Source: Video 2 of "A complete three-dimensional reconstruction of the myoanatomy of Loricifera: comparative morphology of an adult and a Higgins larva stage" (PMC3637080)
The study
The authors map the muscles of Loricifera, microscopic marine animals (under 500 µm), using phalloidin staining, confocal microscopy and 3D reconstruction in adult Nanaloricus sp. and the Higgins larva of Armorloricus elegans. Animals came from shell gravel at about 50 m depth off Roscoff, France. The adult body has a mouth cone, an introvert bearing rings of spine-like scalids, a neck with trichoscalids, a thorax, and an abdomen encased in a cuticular lorica.

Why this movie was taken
It is one of two movies of adult motion, used when discussing what the muscles may do. It is a single-panel light-microscope view of one whole adult; no fluorescent marker or experimental treatment is mentioned. The caption says only "adult Loricifera"; the text cites the movie for adults of the family Nanaloricidae, so the animal is probably Nanaloricus sp., but this is not stated. 179 frames; frame interval, playback speed and scale are not given, and no clock or scale bar is visible in the first and last frames.

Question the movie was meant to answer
How does an adult loriciferan move, and which parts of its body change position or shape as it does so?

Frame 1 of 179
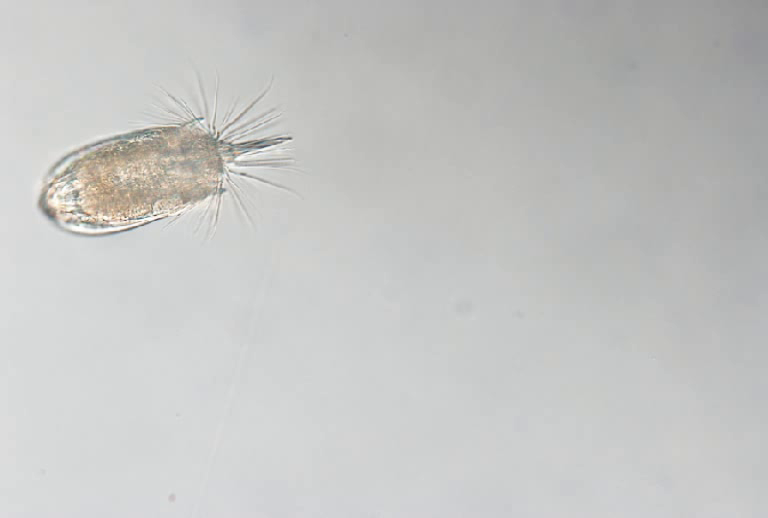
The animal is a single adult loriciferan whose soft abdomen sits inside a stiff cuticular lorica, with a movable front end made of mouth cone, introvert, neck and thorax. The scalids are cuticular spines; in Nanaloricus from Roscoff some are jointed and leg-like (PMC8099068), and loriciferan spinoscalids are reported to have intrinsic muscles (PMC10565385), so they could be swung actively as well as carried by the introvert wall. In loriciferans generally, retractor muscles pull the introvert back into the body, and eversion is thought to depend on body-wall muscles raising pressure in the body cavity. With no label, contrast comes from cuticle and tissue refraction, so muscle action must be inferred from which parts move, and whether the armoured trunk changes shape or is simply carried along.

At the start the introvert is at least partly everted: scalids fan out around the front of the animal, some sweeping back beside the trunk, while a tighter, darker group points straight ahead. That group probably includes the mouth cone or forward-held clavoscalids, which I cannot separate here. The lorica encloses dense, granular tissue, probably gut and other internal organs, leaving a clearer zone toward the rear. The spread scalids could be mid-stroke or at rest; one frame cannot show whether the animal is moving.

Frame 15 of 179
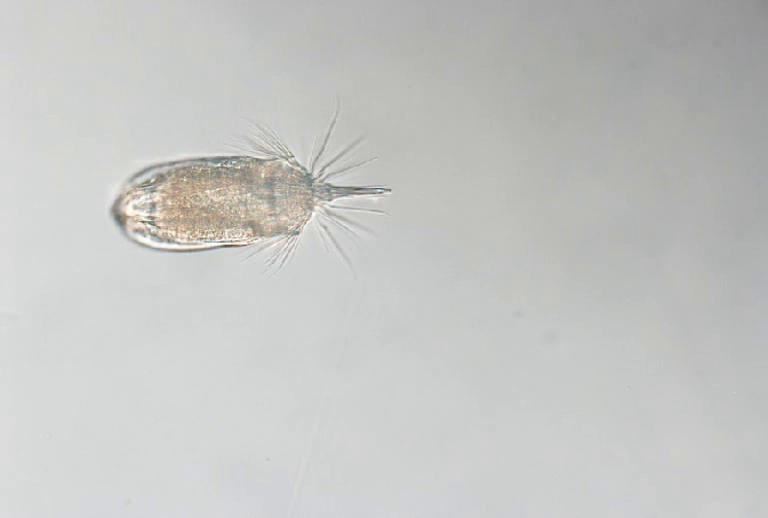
The loriciferan is rowing with its head, repeatedly pulling the introvert and neck part-way into the trunk and pushing them out again. Withdrawn, as at frame 1, the trunk ends bluntly and the scalids stand outward; extended, as now, a tapered neck region emerges and the rear scalids sweep back beside the trunk. Frame 1 was therefore near the withdrawn phase of a stroke, not at rest.

Retractor muscles probably drive withdrawal, with fluid pressure driving extension. The scalids may need little muscle of their own, because rolling the introvert wall outward would itself swing them back. The lorica keeps nearly the same outline, while the mouth cone (probably) still points ahead.

The trunk slides back on withdrawal and forward on extension, then turns slightly, with little net travel. The large late displacement is mostly a stage shift. At this size drag probably dominates, so a near-reversible stroke without grip would gain little ground.

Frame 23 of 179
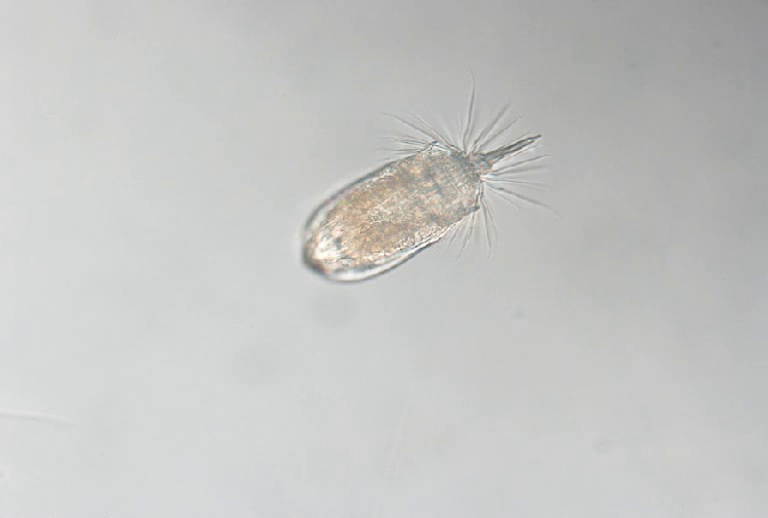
The loriciferan now makes a deep withdrawal followed by a power stroke that genuinely propels it. The introvert sinks into the trunk until the lorica's pointed front rim stands exposed and most scalids fold into a forward brush, while the trunk slips back about a quarter of its length. By the next frame (18 to 19) the neck is out again, the scalids have spread and swept rearward, and the whole body has shot forward about a trunk length and turned by roughly 25–30°. The background stays still during that jump, so my earlier "little net travel" and near-reversible stroke do not hold for this beat.

Scalids that fold for recovery and fan out for thrust would break the symmetry of the stroke; rapid extension may also bring inertia into play. Body-wall contraction probably drives this eversion, and uneven scalid sweep could cause the turn. The introvert then pulls in and comes out twice more, alternating from frame to frame, with little travel, while the lorica remains essentially rigid.

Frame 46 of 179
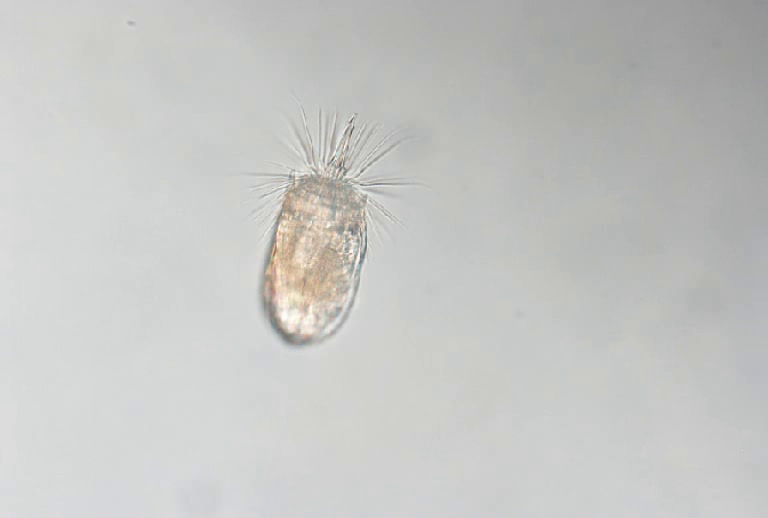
The loriciferan spends most of this interval pumping its head gently with almost no progress, then makes a second propulsive stroke. Between frames 23 and 38 the introvert and neck alternate in and out at least six times, often from one frame to the next, yet the trunk gains only about 3–10% of its length against the drifting background, depending on the phase compared. Each withdrawal gives back part of what the extension won, as drag would predict for shallow strokes.

The deepest withdrawal, at frame 38, leads only to an ordinary extension. The jump comes from frame 40 to 41, with the background still: the body advances about three-fifths of a trunk length and turns by roughly 35°. Frame 40 shows the introvert only partly drawn in with scalids fanned, and 41 shows it fully out, which supports rapid eversion as the power phase. A deep folding just before it is not seen, though strokes this quick could hide one between frames. Repeated turning suggests uneven scalid thrust or active steering.

From 42 to 46 the animal pumps twice more and gains almost nothing, so it does not coast. Its changed internal pattern may reflect slight rolling or tilting, though focus could contribute. The lorica is mainly carried along.

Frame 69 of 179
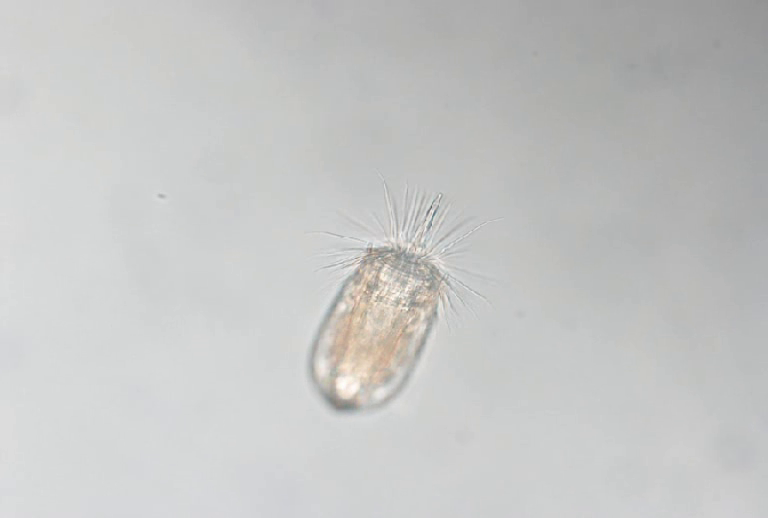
The loriciferan pumps rapidly and for a while gains ground. It is extended at frames 48, 50, 53, 55, 58 and 60 and drawn in between them, so a stroke can take as little as two frames and some may be missed. Judged against the background, the clearer extensions carry the trunk forward by about a tenth of its length, while withdrawals give back from almost nothing to about 7%. The gain between 46 and 61 is nearly half a trunk length, with a turn of roughly 10–15°; from 61 to 69 the strokes become shallower and the animal hardly advances.

The asymmetry probably lies in the scalids. On extension they splay sideways and rearward, presenting more drag; as the introvert sinks, many gather forward and should pull less water back. Retractors probably produce the second posture, and body-cavity pressure the first.

During extension the dark axial structure stands clear of the scalids as a tapering spike, supporting the mouth cone, though fused or bundled appendages remain possible. The front of the trunk shows transverse folds, suggesting flexible neck or thorax cuticle that shortens while the lorica nearly keeps its shape. The altered view of the internal organs may reflect rolling or focus.

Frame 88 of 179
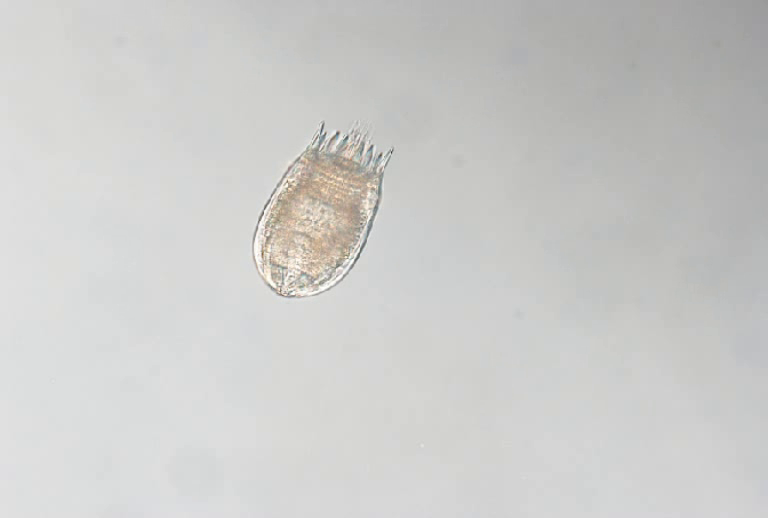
The loriciferan stops rowing and pulls its head almost entirely into the lorica, then stays nearly closed. Between frames 69 and 70 the introvert sinks and the fanned scalids fold into a forward brush. By 75 a ring of stiff spikes stands around only a few protruding scalid tips; these are probably the lorica's anterior spikes, of which a Nanaloricus species from Roscoff has 14 large ones and one small one (PMC8099068). Retractor muscles probably pull the introvert in, folding the flexible neck and thorax; the hold could be sustained contraction or passive packing of folded cuticle.

The trunk slips back by about a third of its length in that first step, then stays nearly still. A deep withdrawal that begins with scalids fanned therefore costs far more ground than the shallow ones.

The lorica becomes about 2% broader as the head goes in, perhaps because its plates yield, though rolling and a focus change could explain so small a difference. Between 82 and 88 the central tuft of scalid tips sinks a little deeper, and transverse folds near the front change, so the packed head is not quite motionless. Closure resembles a protective response, but no trigger is visible.

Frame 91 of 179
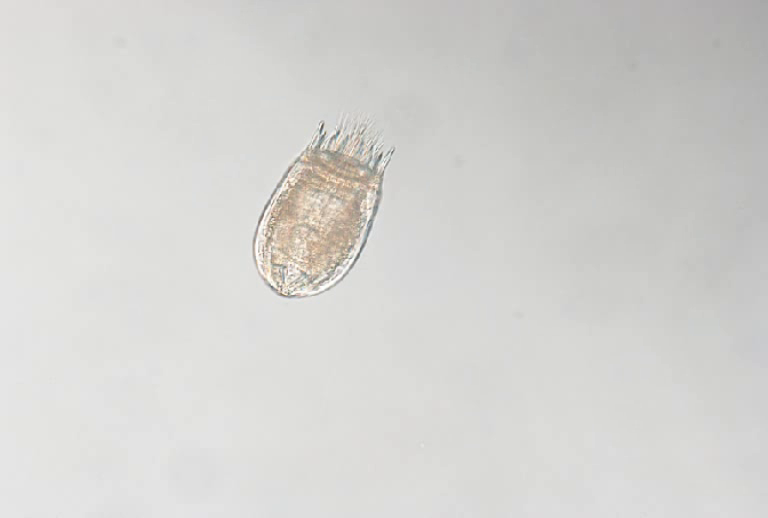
The loriciferan begins to reopen, pushing its packed head outward while the lorica stays where it is. The scalid tips emerge progressively beyond the front rim's spikes, from a small tuft at frame 88 to a broader brush by 91, still bundled forward rather than fanned. Behind them, the transverse folds and the pale and rounded internal structures shift slightly toward the head, and the clear zone at the rear opens a little. The introvert and trunk contents thus seem to move forward together inside the armour.

Retractor relaxation with body-wall contraction probably drives this, raising pressure in the body cavity. Clearer margins between tissue and lorica would fit the soft body drawing inward, though focus could contribute. The lorica's outline barely changes, so no squeezing of the plates is visible.

The trunk holds still against water particles, so early eversion gives no measurable thrust; propulsion probably needs the scalids to spread and sweep, or a faster extension.

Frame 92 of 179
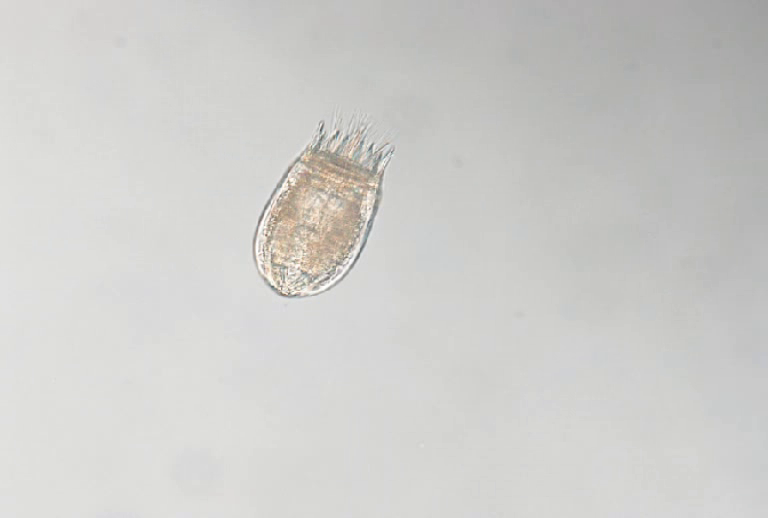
The loriciferan continues to reopen by a small step, its introvert still mostly inside the lorica. The fine scalid tips reach slightly farther past the stiff spikes of the front rim and stand a little more apart, but they remain directed forward, with no rearward sweep. The trunk holds its place and the lorica keeps its outline, so this step again yields no visible thrust.

Inside, the transverse folds behind the rim look straighter and more closely aligned, and the pale area behind them lengthens along the body axis, while the rounded structure farther back and the rear of the lorica barely move. The front of the soft body therefore seems to be rearranging more than the rear, probably as folded neck and thorax cuticle begins to unpack under body-cavity pressure. Over a single frame, though, a slight focus change could alter the internal texture, so the advancing scalid tips are the firmer evidence.

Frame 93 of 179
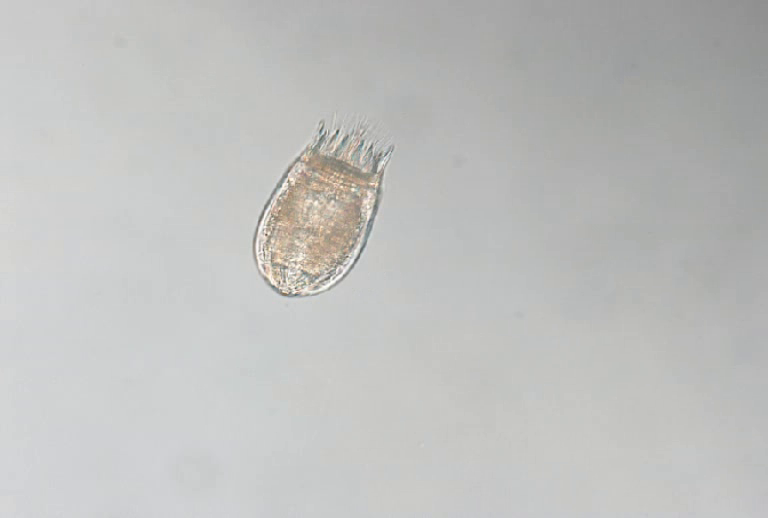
The loriciferan's reopening stalls and slips back slightly. The fine scalid tips, which had been advancing past the stiff spikes of the lorica's front rim, now reach a little less far beyond them, by only a few percent of the trunk's length, and still form a forward brush. The rim spikes, lorica outline and rear end hold their places, so the introvert seems to be moving inside stationary armour rather than the whole animal shifting.

A brief retractor pull, or a dip in body-cavity pressure as body-wall muscles ease, could each produce this; the movie cannot separate them. Just behind the rim, the transverse band looks darker and more compact, as expected if neck or thorax cuticle is folding up again, though the slightly dimmer image could contribute. Reopening is therefore not a steady push, and my last note's "unpacking" may have been one half of a small in-and-out movement. With the scalids still unspread, the trunk gains no ground.

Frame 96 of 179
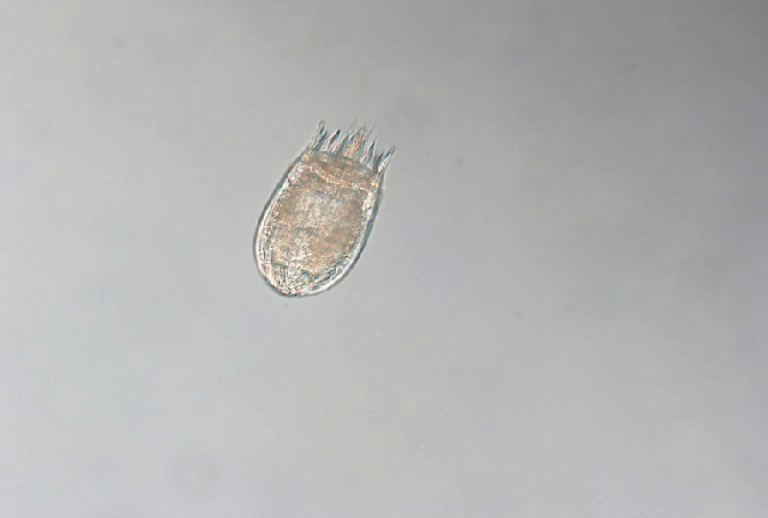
The loriciferan abandons its reopening and draws its outer scalids back in, extending the small slip at frame 93. The broad brush thins until by frame 96 only a narrow central tuft still projects beyond the front rim's spikes, slightly off-centre. The tuft reaches about as far as at 93, so the appendages at the edge of the brush have gone in or closed up while the most central ones stay out. The introvert may be sinking slightly tilted, perhaps through unequal retractor pull, although unequal scalid lengths or a tilted view could look the same.

Behind the rim, the dark transverse band breaks up into a paler zone with a curved fold, probably as the neck and thorax cuticle is carried inward and repacked. This weakens my last note's reading of a dark, compact band as a sign of folding, and the image also dims.

The lorica keeps its outline and the trunk holds still against water particles. The backward slip during the closure at 69–70 began with scalids fanned; here, already bundled and mostly sheltered, they probably push little water.

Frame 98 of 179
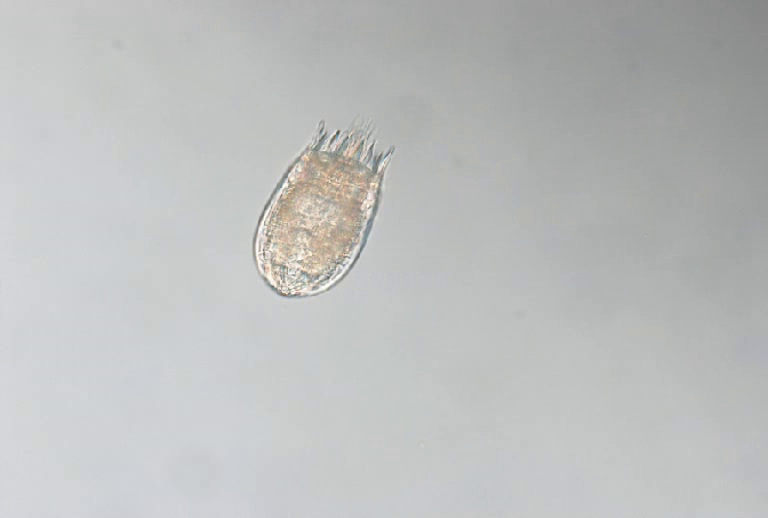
The loriciferan's withdrawal stops, and the animal stays nearly closed, with the introvert held inside the lorica. The few fine scalid tips still reach about as far past the front rim's spikes as at frame 96. They perhaps look slightly more distinct by 98, but the difference is too small to call renewed eversion. The lorica and rear end hold their places against water particles, so the pause costs no ground.

Just behind the rim, the pale curved fold persists through frame 97, then becomes fainter and more broken at 98. The packed neck or thorax cuticle may be resettling as retractor tension and body-cavity pressure come into balance. However, the whole image brightens in the same step and the scalid tips barely respond, so that change is weak evidence of movement. The one-sided look of the tips at 96 is likewise too slight here to support my suggestion of unequal retractor pull.

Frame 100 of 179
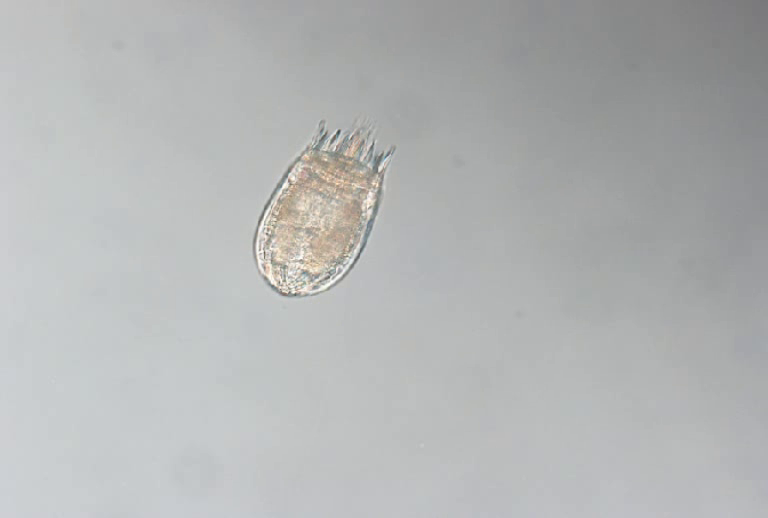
The loriciferan stays closed, with its introvert held inside the lorica, and nothing inside shows a lasting change. The few scalid tips reach no farther past the rim spikes than at frame 98, and the lorica and rear end stay put against water particles, so the animal neither reopens nor moves.

Behind the rim, the curved transverse folds sharpen again by frame 100 into much the same pattern as at 96, and the pale area behind them neither grows nor shifts steadily. The packed neck and thorax therefore end where they began, as expected if retractors or passive packing hold the introvert in. A brief in-and-out movement of tissue at 98–99 is possible, from small contractions of gut or body wall.

The fold faded as the image brightened at 98 and returns as it dims now, so illumination or focus may explain the change, and my suggestion that the cuticle was resettling into balance is weakened.

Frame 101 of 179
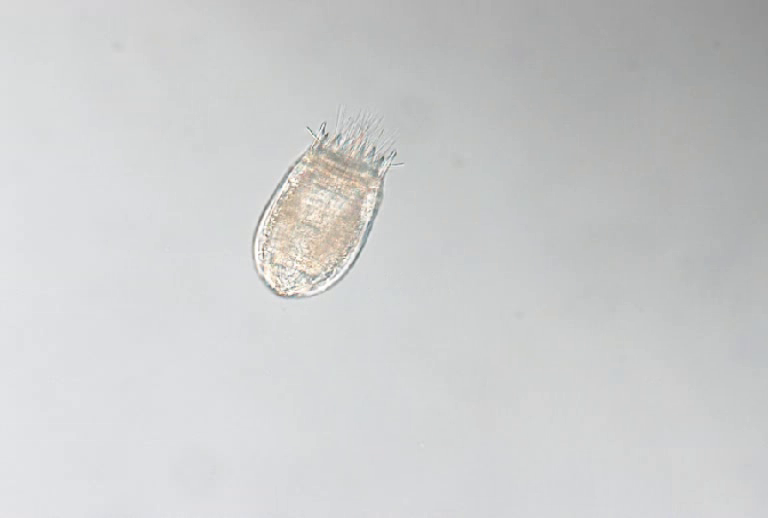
The loriciferan abruptly begins to reopen, pushing the introvert forward further in one frame than at any point in its abandoned attempt around frames 91–92. The fine scalid tips, few and short at frame 100, now form a broad, slightly diverging brush well beyond the lorica's front rim. At each side a thin spine crosses the rim spikes and points outward, probably a scalid or trichoscalid freed as its base reaches the opening.

Sudden retractor release against body-cavity pressure already built up could explain the speed, as could a fresh body-wall contraction. The lorica's outline does not visibly narrow, so squeezing of the plates is not shown. A dark transverse band returns behind the rim, as at frame 93, so it probably marks scalid bases or folded neck cuticle brought near the opening, although the image has also brightened.

The trunk holds still against water particles: even this quick emergence gives no thrust while most scalids point forward.

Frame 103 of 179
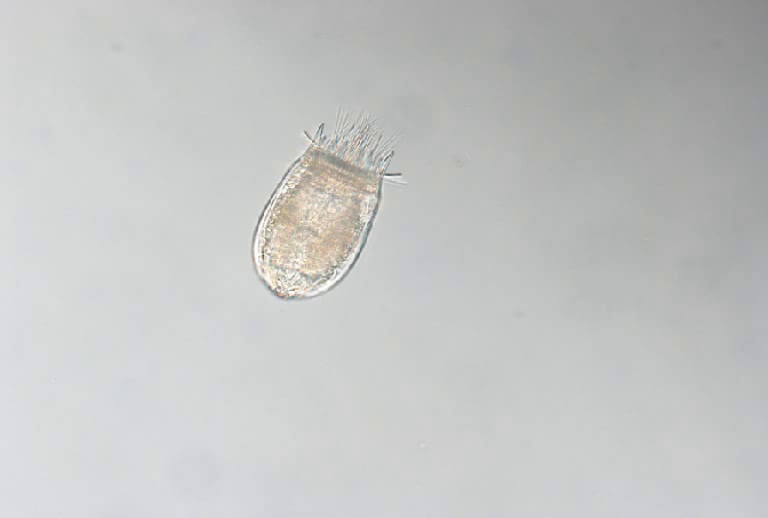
The loriciferan is reopening in pulses: it briefly checks its eversion, then pushes the introvert outward again. At frame 102 the thin lateral spines fold forward against the lorica's rim spikes and the scalid brush looks slightly reduced. By 103 the brush is denser, and the lateral spines swing outward again. On one side two now stand almost at right angles to the body, farther out than at 101.

Muscles at the spine bases could drive this quick swing, but a pulse of eversion could also lever the spines over the rim as their bases move in and out. My last note's picture of spines simply being freed was therefore too one-way. The dark band behind the rim broadens by 103, consistent with more scalid bases or folded neck cuticle gathering at the opening.

The lorica shows no clear squeezing, and the trunk gains no ground against water particles. Splaying a few lateral spines, with most scalids still forward, evidently gives no visible thrust.

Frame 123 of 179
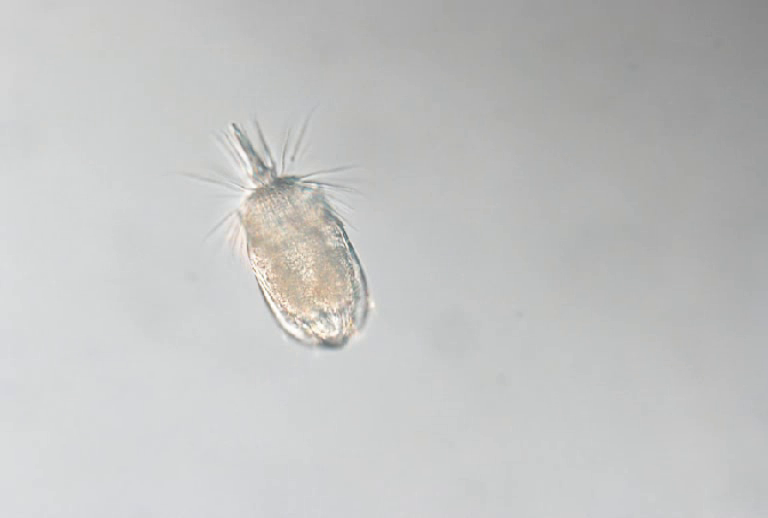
The loriciferan loads slowly, then releases a third propulsive eversion. Between frames 103 and 111 the scalid brush creeps farther out while the lateral spines swing outward and rearward, then fold away, with the trunk still. Because these spines vanish while the brush keeps advancing, my idea that eversion simply levers them is weakened; active swinging by their own muscles looks more likely.

From 111 to 112 the animal jumps about two-thirds of a trunk length and turns about 50°, while the background stays put; one more step adds a tenth of a length. It then gains little through 120, so again it does not coast. Its shift by 123 is mostly the stage, with a true gain of about an eighth of a trunk length.

The introvert stands out at 122, with scalids spread around a tapering axial spike, strongly supporting the mouth cone, and other appendages trail beside the trunk; by 123 it has sunk back slightly. The soft tissue reaches farther forward than when closed, leaving a clearer rear, as expected if body-cavity pressure drove eversion. The lorica narrows by about 5% across the jump, reviving the possibility that its plates yield, though rolling during the turn could explain it.

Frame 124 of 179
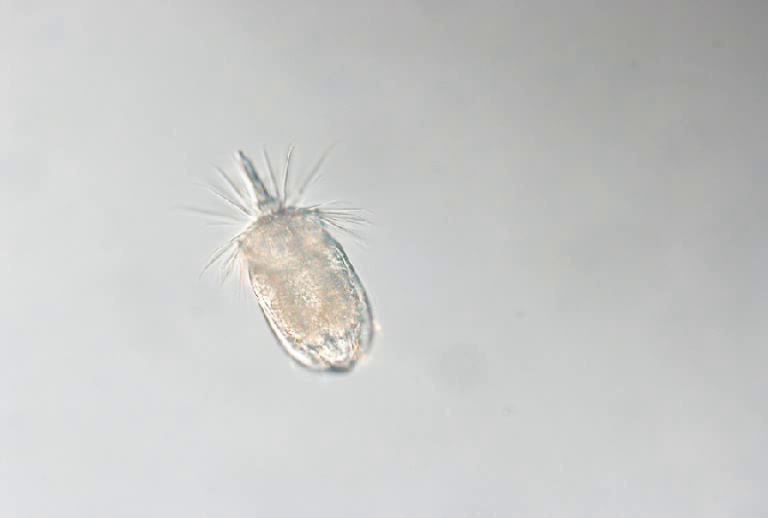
The loriciferan draws its introvert slightly farther in, moving toward the withdrawn phase of a stroke. The mouth cone keeps its length and angle, but its tip ends about 2% of a trunk length nearer the rear of the lorica, and the tapered front of the introvert looks blunter. The crown fills in to a denser, more even fan, with more scalids around the cone and on both flanks.

Retractors probably pull the introvert in, and the inward roll of its wall could gather the scalids into this posture. Muscles of the scalids themselves may help, but because the introvert moves at the same time this step cannot show that they act alone.

Most of the animal's displacement is shared with the background, so it is drift or stage movement. The trunk gains at most a few percent of its length, too little to call a propulsive stroke. The lorica neither visibly narrows nor turns.

